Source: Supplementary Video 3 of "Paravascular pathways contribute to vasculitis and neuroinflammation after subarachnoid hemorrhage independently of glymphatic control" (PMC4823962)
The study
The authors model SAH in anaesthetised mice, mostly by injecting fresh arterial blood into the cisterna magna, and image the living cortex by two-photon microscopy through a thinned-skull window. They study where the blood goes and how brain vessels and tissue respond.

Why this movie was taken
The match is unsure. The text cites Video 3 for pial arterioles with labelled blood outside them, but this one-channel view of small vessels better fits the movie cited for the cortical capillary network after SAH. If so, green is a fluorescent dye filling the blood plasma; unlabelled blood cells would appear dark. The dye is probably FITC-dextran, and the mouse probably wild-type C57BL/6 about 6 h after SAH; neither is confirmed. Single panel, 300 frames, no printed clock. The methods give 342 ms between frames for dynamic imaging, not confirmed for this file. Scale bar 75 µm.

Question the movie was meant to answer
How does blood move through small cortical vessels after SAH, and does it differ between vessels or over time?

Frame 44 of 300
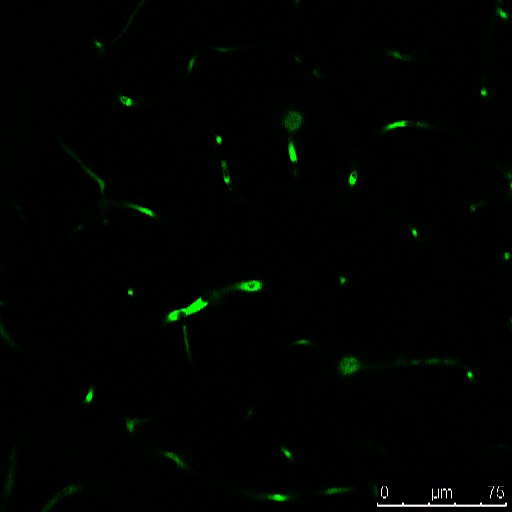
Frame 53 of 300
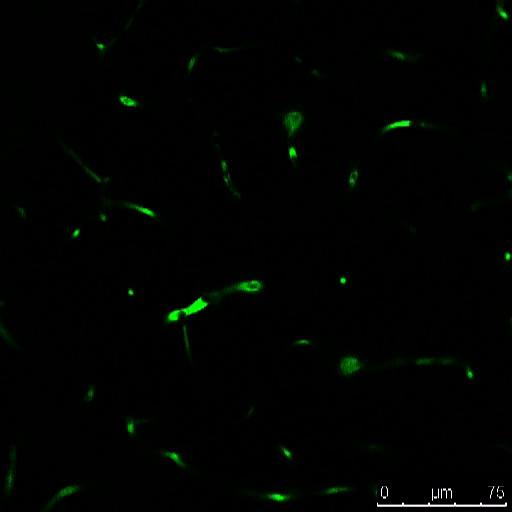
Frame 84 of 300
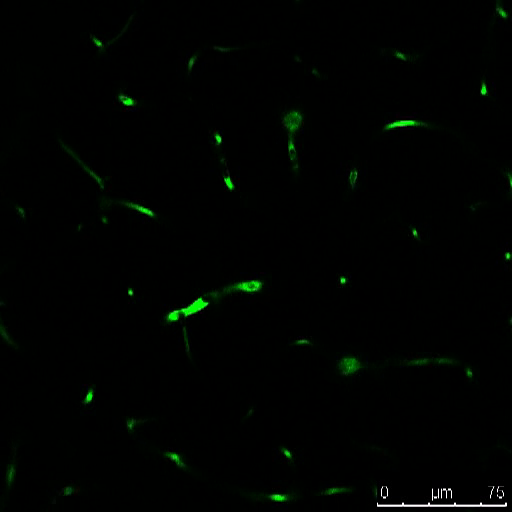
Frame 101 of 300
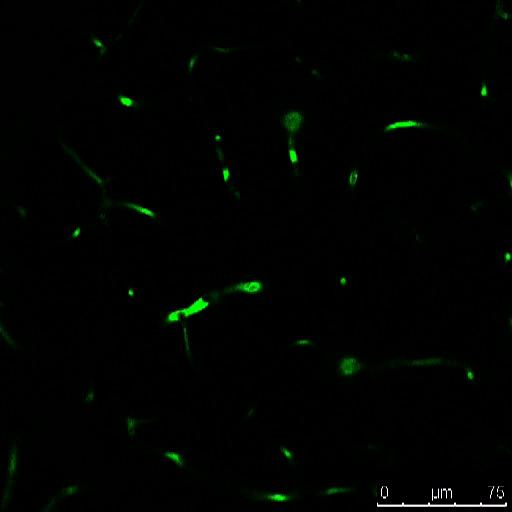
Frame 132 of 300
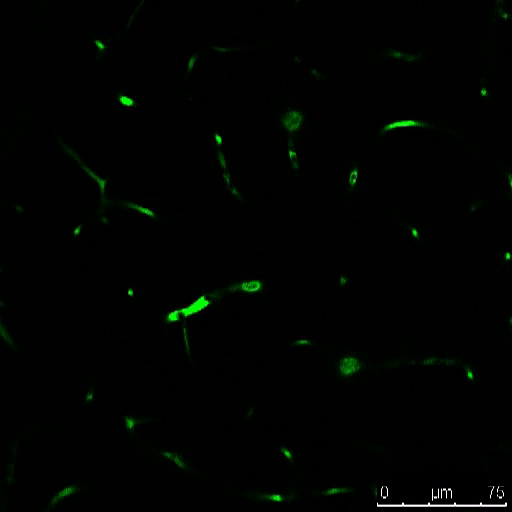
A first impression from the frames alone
The small profile goes dark before the arched capillary stops and regains plasma long before it restarts. Seen: the small profile flickers until about frame 43, fades by 47 and stays dark. The arched capillary keeps exchanging cells until 55 and is static from 56. Plasma returns to the small profile without flicker from about 216-222 and stays visible in many late frames. The arched capillary shows a cell gap again only at 299-300, when the joining limb also refills. Inference: cells may park near this profile first, arrest then spreads along one path, and plasma seeps past about 26 s before cells are released (at the stated rate). This would be a leaky plug that lets plasma through before red cells, and it gives a candidate site for the unseen obstruction. Not proven: continuity of the three pieces, and whether the profile is upstream or downstream.

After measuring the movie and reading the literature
One capillary stall: stepwise onset, abrupt release
In one stall in one mouse brain after bleeding, a small vessel spot went dark about 4 seconds before a nearby capillary stopped, brightened again while that capillary stayed still, and the area restarted abruptly about 80 seconds after the stop; whether plasma leaked past a plug is untested.

What could not be tested comes first. One plane and one dye cannot show that the three pieces connect, what the dark material is, or how fast plasma moves. This is one event in one movie; the two other movies have no comparable view.

The sequence itself is real. Until frame 43 the small profile alternates between plasma and cells. It dims over 43-50 and stays dark for about 160 frames. The arched capillary passes cells to frame 55, then only creeps, then lies still to 298. At an assumed 342 ms per frame the lead is about 4 s and the stall about 83 s. The profile brightens from about 190, fastest at 211-222, some 28 s before restart. At 299 the joining limb jumps (z 16, against at most 4.3 in the previous 240 frames) while none of ten control vessels does, and a cell gap is seen at the arch's right end, then mid-arch at 300.

Is the recovery an imaging effect? The profile rises 94% across 211-216, while 14 other regions change by 17% or less. Sliding the dark image by up to two pixels in y does not brighten it, and its signal does not follow frame jitter. In-plane drift is therefore excluded. Axial drift is not: brightness slides along the arch and the edge piece dims by half.

What it means is less certain. Direction before arrest cannot be read: of 22 gap pairs, 12 step left, 8 right and 2 stay. Only the slow leftward creep after the stop and one pair at restart suggest that the profile side is upstream. The arch carries fewer cells between the two arrests, as a partial lodgement would cause, but the window is short and partly chosen afterwards. A hidden branch beyond the edge explains the lag as well. A steady plasma leak is not shown: the limb does not fill before 299, and the bright limit moves only 2-3 pixels, which fits a parked cell shifting.

The source paper shows this field in Supplementary Figure 4 but marks a dark shape in the central vessel as microthrombosis evidence; its inset covers the arch. The passages read do not mention this stall. That this capillary restarts within the movie shows that at least this one arrest was temporary.

Leukocyte plugs watched from onset to release are known in another model, and capillary plugging after SAH is known. What remains is one SAH stall with a legible order: modest interest. A z-stack through the right edge, line scans and Ly6G or platelet labels would decide it.

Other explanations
1. Slow axial (z) drift brought static plasma into focus (recovery only), about 25%.
- For: slow brightness slide along the arch and edge dimming; y drift grows at 190-210; the profile is oblique.
- Against: 0 of 14 other regions shows a comparable step; y drift is flat at 211-222. In-plane shift alone is ruled out up to 2 px in y. A z shift was not testable in one plane. It cannot explain 43-47 or 299.

2. True plasma leak past a plug for about 28 s, about 20%.
- For: bright without flicker.
- Against: limb dims (2.3 to 1.6) rather than filling; no tracer of motion.

3. Two branches meeting off-image, the arch arresting second through flow redistribution, about 30% (alternative to a leaky series path).
- For: the lag; the edge piece freezes with the arch.
- Against: nothing decisive; the restart fits it too.

4. Unconnected vessels, coincidence, about 15%.
- Against: limb jump and arch gap within one frame after 240 still frames.

5. Repeated frames, gross defocus or bleaching as cause of the stall: rejected. Neighbours keep flickering; arch mean only 31 to 29. Consecutive frames always differ.

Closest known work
Nearest: PMC8833245 (opened). Two-photon time series of leukocyte capillary plugs in mouse cortex, with both beginning and end seen for plugs under 100 s, and brief slowing as white cells squeeze through. Same: a transient stall and release of similar length. Differs: CAR-T model, labelled cells.

- PMC8395146 (opened): leukocytes sticking in and plugging capillaries 3 h after SAH, infrequent. Same disease and method; repeated scans, no onset-release order in the passages read.
- PMC10495839 (opened): most stalls under 8 s; upstream and downstream effects predicted; not SAH.
- PMC13334891 (opened): review; a stalled vessel can alter flow upstream and downstream and may trigger further stalls.
- PMC11537984 (opened): neutrophils, monocytes and erythrocytes stall near pericytes.
- PMC12081204 and PMC12340613: abstract openings only.

Left as new: one SAH stall seen with its onset order, the return of plasma signal at one site about 28 s before cells moved, and release. I found no paper reporting that order, but the search was short and only passages were read.

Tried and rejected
- In-plane drift as cause of recovery: rejected up to 2 px in y.
- Frame jitter driving the profile: no significant correlation in 8 of 8 tests.
- A field-wide step at 211-222: 0 of 14 other regions comparable.
- Reading arch direction before arrest from gap steps: failed, 12 left, 8 right, 2 unchanged of 22. My earlier claim of leftward flow at the stop is narrowed to the creep after it.
- "All pieces restart in frame 299": narrowed. The limb is clear (z 16.1); the arch ROI mean is clear only at 300, though a gap is visible at its right end in 299.
- Limb freezing with the profile at 43: not supported.
- Vessel (343,281), static to 32 then flickering: no link could be shown.

